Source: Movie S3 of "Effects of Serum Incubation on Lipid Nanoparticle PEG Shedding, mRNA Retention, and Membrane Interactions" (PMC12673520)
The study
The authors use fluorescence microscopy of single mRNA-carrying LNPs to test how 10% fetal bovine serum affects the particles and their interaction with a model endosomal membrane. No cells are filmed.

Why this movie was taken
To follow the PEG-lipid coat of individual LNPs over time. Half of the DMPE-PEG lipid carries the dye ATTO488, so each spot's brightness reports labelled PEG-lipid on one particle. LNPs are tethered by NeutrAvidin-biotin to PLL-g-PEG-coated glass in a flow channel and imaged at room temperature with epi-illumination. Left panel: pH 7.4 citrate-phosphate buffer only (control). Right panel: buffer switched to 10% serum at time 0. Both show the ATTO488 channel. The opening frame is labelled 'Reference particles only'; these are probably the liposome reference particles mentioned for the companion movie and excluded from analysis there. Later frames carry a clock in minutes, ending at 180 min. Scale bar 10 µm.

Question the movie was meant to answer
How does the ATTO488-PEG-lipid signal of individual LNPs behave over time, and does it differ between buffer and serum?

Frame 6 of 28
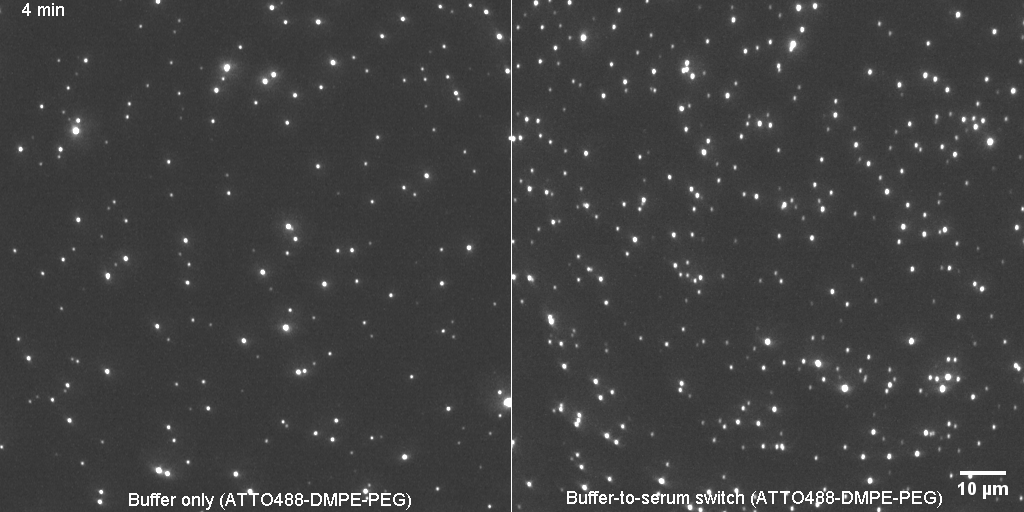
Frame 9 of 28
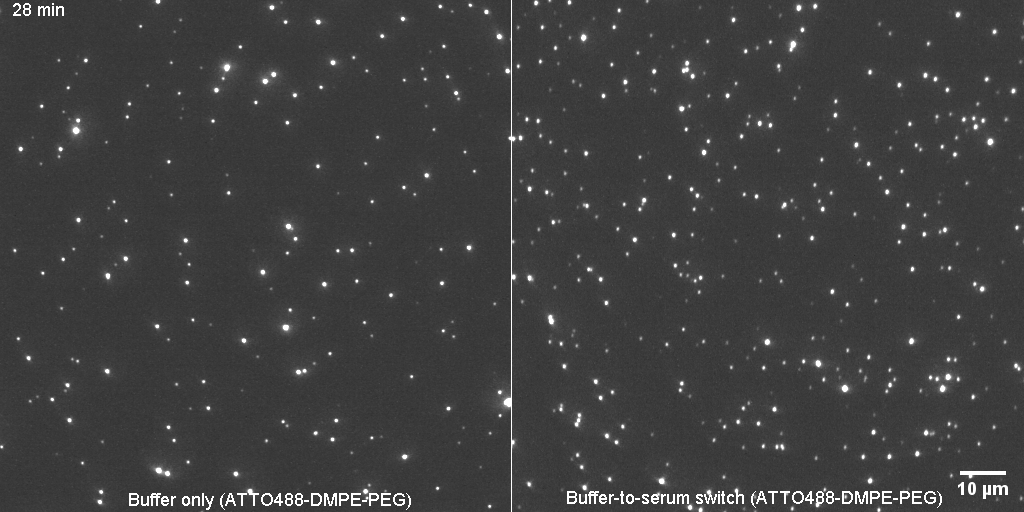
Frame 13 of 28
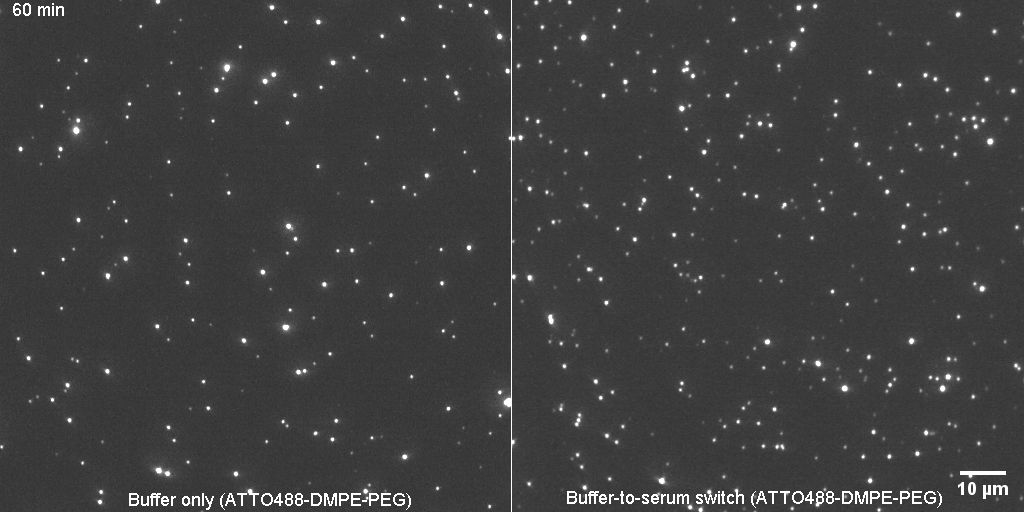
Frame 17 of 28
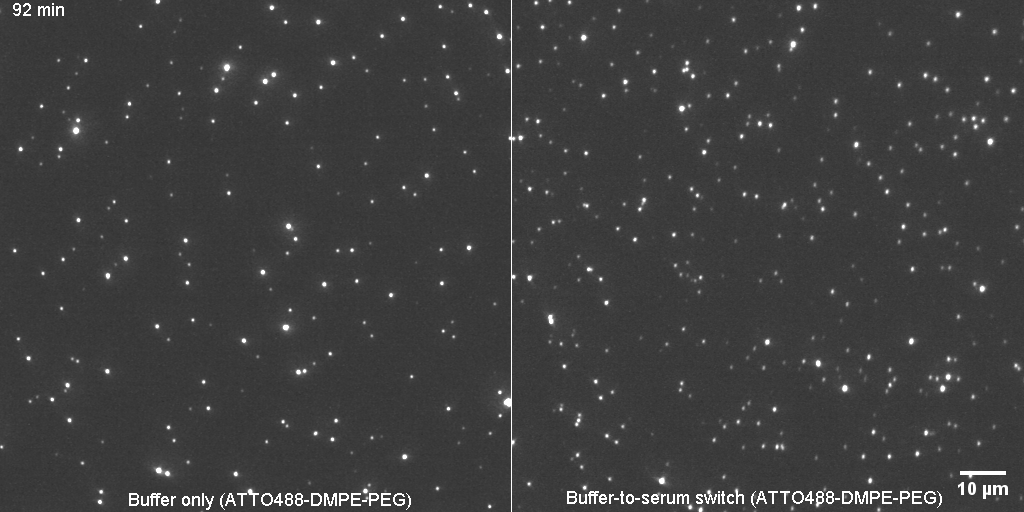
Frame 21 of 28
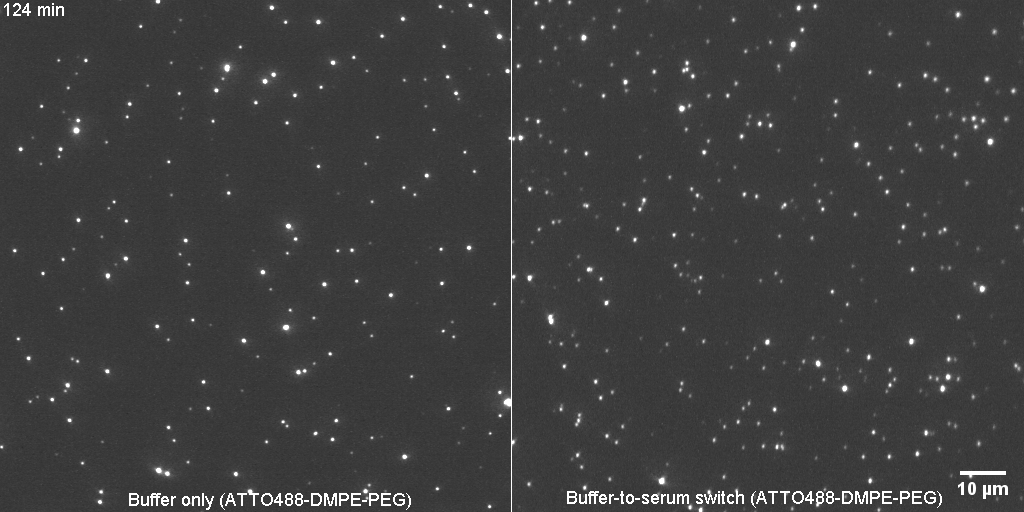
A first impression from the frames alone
Some serum-side reference particles seem to gain ATTO488-channel signal while neighbouring LNPs lose it. Seen: in frames 2–5 the two members of the close pair look similar. By about frames 11–14 the right-hand one, a reference position from frame 1, is clearly larger and brighter, and in frames 20–28 it is among the brightest spots. Its left-hand partner, absent in frame 1, fades to a faint spot. Several other frame-1 positions also look stronger late than around frames 2–7. This qualifies my notes, which said serum-side reference particles stay level; an average could hide particles that rise. Established: short-anchored PEG-lipids can move between lipid surfaces. Inference: some label shed by LNPs may insert into reference liposomes even with serum acceptors present. Other explanations are relief of self-quenching or leakage in the reference particle, binding of fluorescent serum material, an LNP landing on the same spot, or a focus change. Focus alone does not easily make one member of a pair rise while the other falls. This is judged by eye, and clipping hides the size of the rise.

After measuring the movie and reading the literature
Marker particles brighten as their red signal fades
Some marker particles do get brighter in green while neighbouring drug particles fade, but this happens even more often without serum and goes with loss of the markers' own red signal, so it is most likely a dye effect and not lipid moving from the drug particles to the markers.

The first reader saw correctly that some serum-side reference particles brighten while LNPs fade. The right-hand member of the named pair about doubles in a fit that ignores clipped pixels and rises 1.7-fold from its pre-switch level in a plain aperture, while its partner loses about three quarters of its signal. Part of its larger look is clipping and spot widening.

The tests that would settle the cause cannot be run here: reference particles alone with and without serum, and a deliberate acceptor bleach. What can be tested speaks against insertion of label shed in serum. Without serum 38 of 43 references rise by more than 10%; with serum 17 of 56 do, and only 3 of 55 in the never-clipped set. When serum arrives and LNPs shed fastest, references fall to 0.90 while buffer ones rise to 1.13; later both climb similarly. The serum field has about three times as many LNP spots but no larger gain, and distance to LNPs does not matter. At matched dye ratio a late serum excess of 1.05 (CI 1.00-1.10) remains possible.

Movie S4 shows the same fields in Cy5. Almost every reference appears there too, and its red falls to about 0.3 along one curve in both panels. Green gain follows the particle's red/green ratio (rho 0.84 buffer, 0.62 serum). In serum 14 of 27 red-rich references rise against 2 of 27 red-poor ones, and 15 of 16 risers have green climbing as red falls. Size, clipping and pick-up between frames 1 and 2 do not remove the link. The named particle is red-rich and loses about 90% of its red. This fits bleaching of an energy acceptor releasing its donor, a textbook effect, and explains why only some serum-side references rise.

Energy transfer is inferred, and several measurements do not fit. Frame-1 ratios in unclipped particles do not predict gain. Between frames 1 and 2 serum-side red more than halves with 7% green gain, and buffer-side green rises 24% with almost no red loss. Gain is unrelated to the fraction of red remaining, and 5 of 54 serum references lose both colours together. Frame 1 may differ in time, focus or scaling; a small lipid transfer is not excluded.

The paper plots LNPs only. The claim reaches no further than these references, one field per condition: they are not constant-brightness standards, and they dip about 17% relative to buffer at the serum switch. As biology, the finding is most likely an artefact of reference dyes.

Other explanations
A. Serum-shed ATTO488-PEG-lipid inserts into references (first reader). For: after the switch drop, at matched ratio, serum references rise 1.05-fold (CI 1.00-1.10) relative to buffer; the named particle rises from frame 6. Against: 38 of 43 rise in buffer vs 17 of 56 in serum; references drop just when LNPs shed fastest; 319 vs 108 LNP spots and larger signal loss without larger gain; no relation to nearest LNP or local density. About 5% as main cause; a few-percent contribution is not excluded.
B. Slow transfer from LNPs or loading solution in buffer, then stripped by serum. For: frame 1-2 green gain without red loss on the buffer side; serum drop at matched ratio 0.83 (CI 0.80-0.88). Against: gain tracks each particle's red content; unaffected by frame 1-2 pick-up; no proximity effect; continuous flow. About 10% as contributor.
C. Self-quenching relief by green bleaching, or leakage. For: rise without serum. Against: does not by itself predict red/green dependence. About 10%.
D. Focus or lamp change. Against: LNPs and references move oppositely in the same frames; gain vs width change -0.14 buffer, 0.29 serum. It contributes in serum; about 4% as main cause.
E. Serum autofluorescence binding or late LNP landing. Not needed in buffer; background flat. About 2%.

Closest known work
PMC2571114 (opened), nearest: donor fluorescence rises when the acceptor is photodestroyed. Same principle; there deliberate and in cells, here incidental on surface-bound reference particles. Left as new: only that these particular references are not constant in brightness.
PMC12673520 (source; opened): same experiment, LNP traces only.
PMC13676829 (passages opened): PEG-lipids shed to lipoproteins, membranes and other lipid assemblies; FRET readings can change without PEG loss. No immobilised reference particles in the passages read.
PMC7599733 (passages opened): anchors shorter than C16 may be insufficient; no single-particle reference test in the passages read.
PMC5626757 (search opening only): spontaneous lipid transfer between vesicles; different lipids and assay.

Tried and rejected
Label text detected as particles in frame 1 was removed. Gain vs LNP proximity, LNP density, radial and x/y position: no relation. A ratio test sharing a frame between both variables was replaced by independent frames. Frame-1 ratio: no relation in the unclipped sets (0.07 and -0.16; 0.24 and -0.04); 0.49 in buffer only when clipped spots are fitted. Frame 1-2 pick-up as confounder: rejected. Fraction of red remaining: no relation, while the amount of red lost relates strongly. One script failed with a syntax error and was rerun as a check.

